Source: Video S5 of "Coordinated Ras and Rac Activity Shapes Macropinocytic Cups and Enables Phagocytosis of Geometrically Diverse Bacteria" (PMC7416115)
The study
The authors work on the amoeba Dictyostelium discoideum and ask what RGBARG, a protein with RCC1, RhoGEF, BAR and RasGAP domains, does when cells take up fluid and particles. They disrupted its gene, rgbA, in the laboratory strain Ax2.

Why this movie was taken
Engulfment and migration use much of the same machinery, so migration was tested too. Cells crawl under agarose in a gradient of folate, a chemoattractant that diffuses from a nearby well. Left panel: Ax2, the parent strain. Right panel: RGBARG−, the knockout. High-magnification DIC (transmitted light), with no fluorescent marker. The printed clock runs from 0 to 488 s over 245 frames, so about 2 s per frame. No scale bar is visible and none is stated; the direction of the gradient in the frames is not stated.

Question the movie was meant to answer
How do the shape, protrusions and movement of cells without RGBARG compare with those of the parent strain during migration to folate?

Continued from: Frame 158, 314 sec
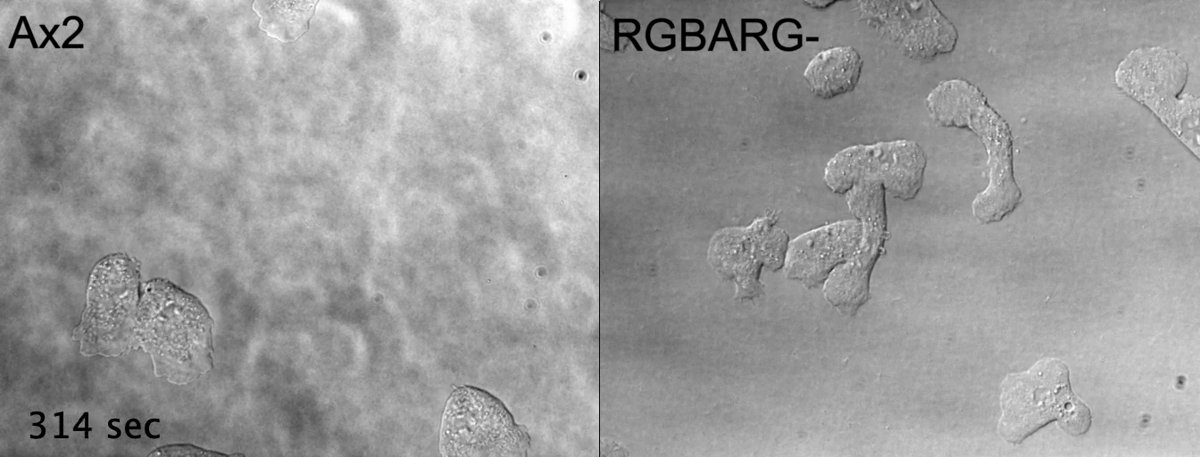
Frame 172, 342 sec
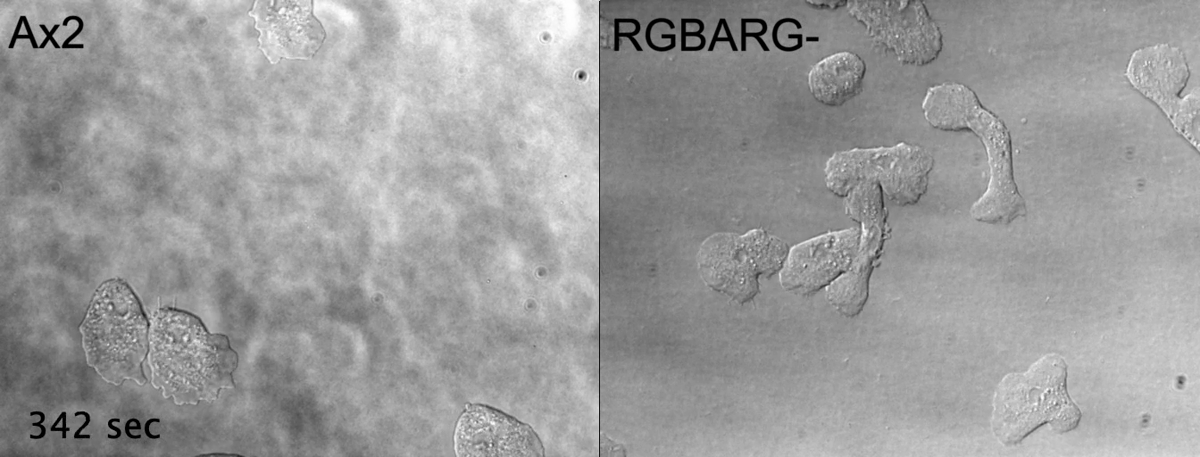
The paired Ax2 cells travel forward together again: both rears advance by about a quarter of a cell length, and the follower's front regains ground after its pause. A sharp border now runs from rear to front, further evidence against fusion. The follower draws in its jagged outer flank. The leader leaves straight retraction fibres behind and, from about 332 s, sends a thin, organelle-poor lobe out sideways on its free flank. Actin assembly can therefore start a side protrusion in the parent without stalling the cell.

Among the knockouts, the outer packed cell withdraws its old spikes and spreads a broad margin around its narrow new lobe. The lobe shortens because the body fills in beside it while its tip holds position, so the repolarised front widens and is not lost. The dumbbell widens its neck, so its lobes merge into a broader body. A dark body in its rear vanishes between 316 and 318 s and a small one beside it between 324 and 326 s, probably contractile vacuoles discharging. The uncrowded club spreads one end into a pointed foot yet keeps its neck. Without RGBARG, remodelling still yields little travel in these cells.

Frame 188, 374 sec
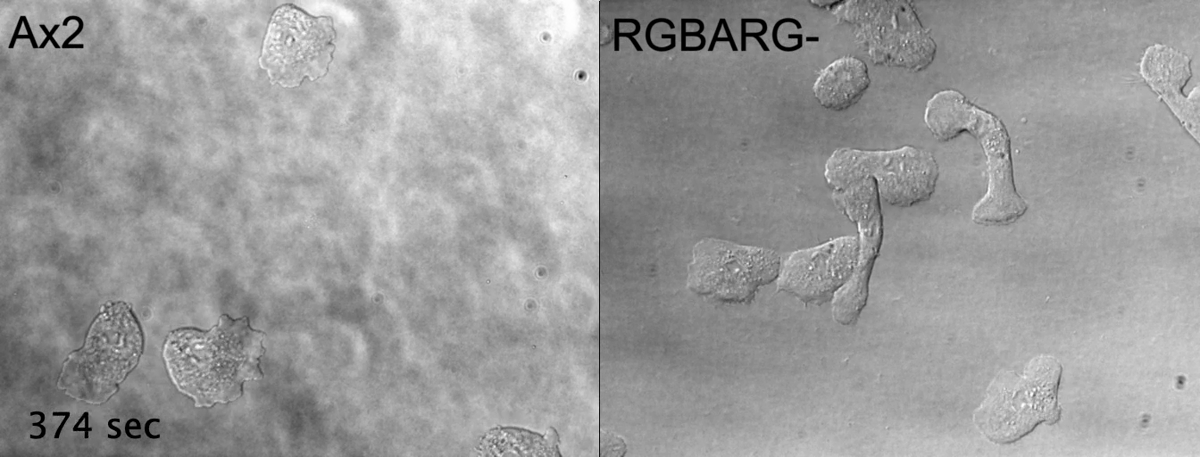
The paired Ax2 cells break contact and steer apart, each by shifting protrusion to its free side. Their border peels open from front to rear, leaving a clear gap by about 364 s. The leader's thin side lobe widens and turns jagged while its forward edge stalls and its rear keeps drawing in, so the lobe may be becoming a new front. My note that this side protrusion did not stall the cell was therefore premature. The follower withdraws its front corner nearest the leader and spreads the opposite one, bending its axis. Local inhibition of Rac where they touched is possible, but so is simple competition within each front. Another Ax2 cell, near the upper edge, advances along the shared heading.

Among the knockouts, the dumbbell retracts its side lobe and extends its opposite end, becoming compact, so rival lobes can resolve without RGBARG. The outer packed cell's spreading margin catches up with its pointed lobe, leaving a broad, blocky outline. The mushroom-cap cell is now about twice as wide across the Ax2 heading as it is long, and its stem neighbour sheds its fibres. The uncrowded club flares its foot yet stays almost in place.

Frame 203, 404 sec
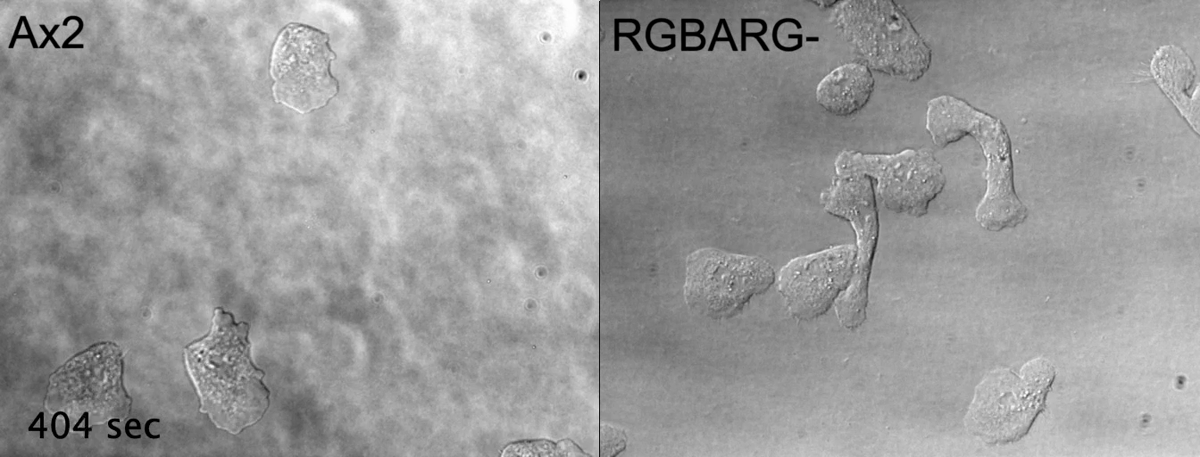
Ax2 cells resolve competing protrusions while keeping their course. The leader draws in its smooth rear flank and most of its jagged side lamella, spreads a front along the shared heading, and becomes elongated; the shrunken lamella ends up as a knobbly tail. My note that the side lobe was becoming the new front now looks wrong: it lost out, probably to stronger Arp2/3 activity up the gradient plus myosin II contraction at the sides and rear. The follower sheds its rear spikes and brings its rear forward by about a third of a cell length. The Ax2 cell near the upper edge advances too, its front further than its rear.

Knockouts mostly redistribute mass. The uncrowded club rounds its foot while its opposite end grows a corner, so neither end dominates. The dumbbell's small lobe is set off by a deeper notch as the cell keeps moving sideways; its compact shape did not last. The border between the mushroom's cap and stem, two neighbouring cells, grows clearer as the cap cell narrows where it overlies the stem cell. A cell at the field's edge retracts one end, leaving fine fibres, so contraction still works without RGBARG.

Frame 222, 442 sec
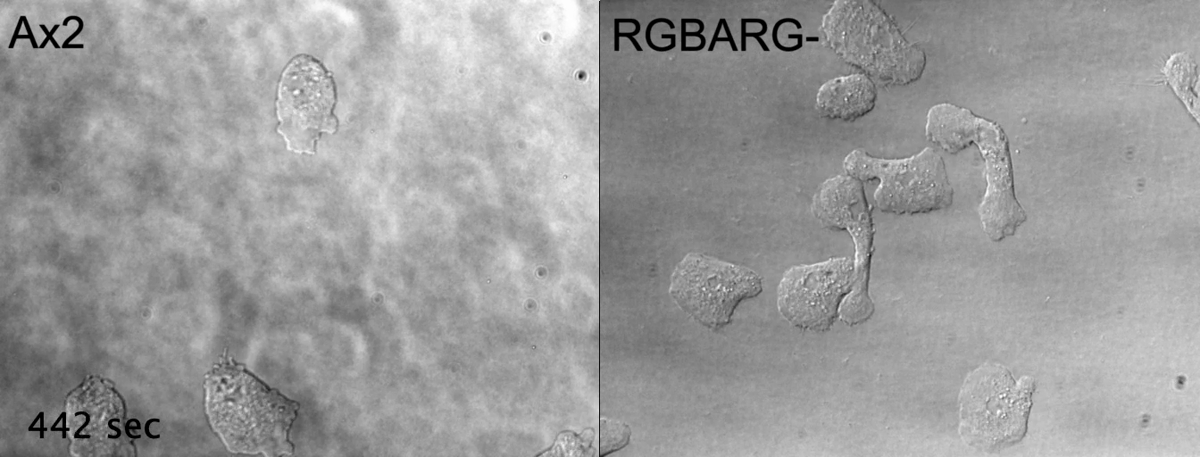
Ax2 cells keep moving by clearing their rears. The leader collapses its knobbly tail over about 20 s, leaving a blunt end with a fan of fine retraction fibres. Its rear advances by roughly a third of a cell length, probably as myosin II contraction pulls faster than the last adhesions release. The follower's rear narrows and rounds, though both fronts have left view. The Ax2 cell near the upper edge covers a similar distance, smoothing its rear into a dome behind a narrower, lobed front.

Knockouts advance less. The two mushroom cells start to come apart: the stem cell's head rounds up and a sharp border separates it from the cap cell, whose broad body shifts away and leaves a slender arm reaching back over the stem. The stem cell itself still has a long, thin neck. The dumbbell draws its lobe down to a knob and moves on sideways. The club slightly extends its foot but keeps its neck, so without RGBARG elongated shapes persist even where retraction works elsewhere.

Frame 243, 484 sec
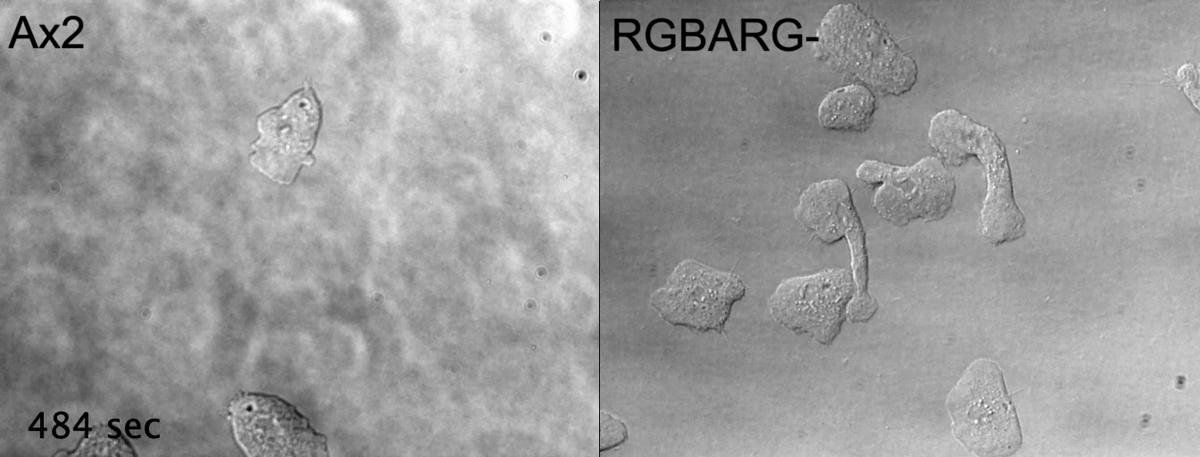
Ax2 cells finish as they began, drawing the rear in behind a moving body. The upper cell advances by about a third of its length and turns slightly. Its domed rear tapers to a fibre-tipped tail while its thin, jagged front spreads more to one side. The leader clears its rear spikes to leave a smooth rim, consistent with adhesion release under myosin II contraction. Two small dark bodies appear in the upper cell's rear by about 458 s and join into one between about 474 and 480 s, probably contractile vacuole bladders fusing as they fill; the leader's rear keeps a similar dark body.

Knockouts resolve some extra lobes but gain less ground. The dumbbell absorbs its knob within about 20 s and becomes a compact, elongated cell, still moving sideways with its long side leading. The two mushroom cells pull apart. The stem cell nevertheless keeps its neck, so contact with the cap cell was not what maintained it, though its foot still touches another neighbour. The club hardly moves. Across this small sample, knockouts can retract and can hold a broad front, as the dumbbell has done for most of the movie; what they lack is speed, and in some cells a shared heading. Altered Ras or Rac activity could cause this, but the movie cannot test it.

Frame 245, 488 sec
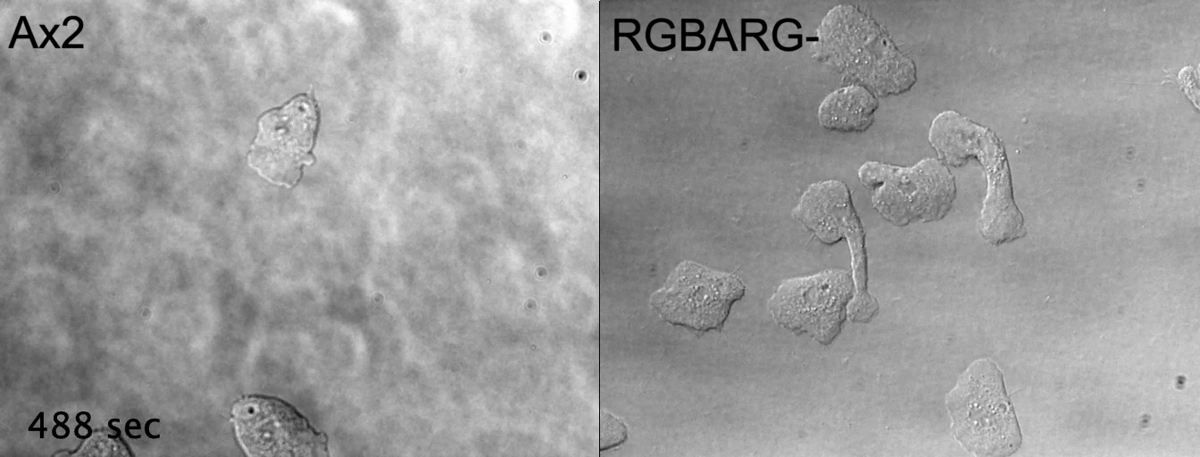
The upper Ax2 cell is still crawling in the last 4 s. Its thin front gains about a twentieth of its length as its fibre-tipped tail is drawn in, and a notch in one flank fills with spreading margin. Front assembly and rear contraction therefore remain coupled, probably through Arp2/3 actin and myosin II. The dark round body in its rear pales slightly but stays, as does the leader's, so neither probable contractile vacuole is seen to discharge.

The knockouts barely travel. The former mushroom-cap cell slightly narrows the cleft beside its small side lobe, which remains distinct from the body. The stem cell keeps its neck and the club its shape, though 4 s is too short to judge any of them. This interval neither strengthens nor weakens the idea of an altered front without RGBARG.

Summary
*Dictyostelium* cells move by assembling actin at a front and contracting the rear. From other work, Ras and Rac drive the front through Arp2/3, and myosin II contracts the rear; none of these is labelled here. Ax2 cells shared one heading, probably up the folate gradient, from about 30–58 s, with thin lamellae ahead of granular rears. They still formed rival protrusions. A cell blocked by another split its front at 110 s, then lost the extra lobe by 170 s. Two cells ran side by side from 232 to 342 s and steered apart by 374 s, and one reduced a side lamella to a tail by 404 s.

Knockout cells protruded and retracted throughout, but travelled less. Lobes collapsed at 58, 82 and 110 s, and one cell reversed a slender lobe into a rear at 286–314 s, briefly moving at about the Ax2 pace. The dumbbell moved steadily sideways behind a broad front, the mushroom-cap cell spread crosswise over a separate neighbour, and the club kept its neck and hardly moved.

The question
The movie answers it partly. The middle Ax2 cell covers about two cell lengths between 0 and 232 s, and the upper one about one between 374 and 488 s. Over all 488 s, three trackable knockouts cover about one and a half lengths, two cover just under one, and the club less than half. If scales match, they move at roughly 15–40% of the Ax2 speed. Most drift roughly along the Ax2 heading; the dumbbell and the stem cell went sideways. Knockouts are more often elongated, necked or multi-lobed (0, 110, 232 and 374 s), but some of that elongation lies across the direction of travel, as a broad front.

A low-magnification movie of the same strains, with many more cells, supports this. By rough automated tracking, knockouts move at about half the Ax2 speed, mostly toward the same side, on paths at least as straight, and broadside: about 1.7 times wider than long, against about 1 for Ax2. Loss of RGBARG therefore seems to give slow cells with broad, lasting fronts more than cells unable to keep a front. Crowding, few cells and an unstated gradient direction limit the present movie. Altered Ras or Rac activity fits but is untested.

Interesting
1. Some knockouts lead with their long side: the dumbbell throughout, and the mushroom-cap cell while it spread to about twice as wide as long by 374 s. Larger Ras or Rac domains could widen the front. I am confident of the shapes, not the cause. Image active-Ras, Rac and actin reporters, with RGBARG re-expressed.

2. Narrow necks persist in other knockouts: the club's from early on to 488 s, and the stem cell's after its neighbour left. The ends may both protrude or adhere, or cortical contraction may be uneven. I am confident of the necks, not the cause. Image myosin II and adhesion in isolated cells.

3. Ax2 cells split, align and steer apart around contact. This could be obstruction, local Rac inhibition or competition within each front. I am confident of the behaviour, but it involves one pair. Compare many collisions with encounters against inert obstacles, using a Rac reporter.

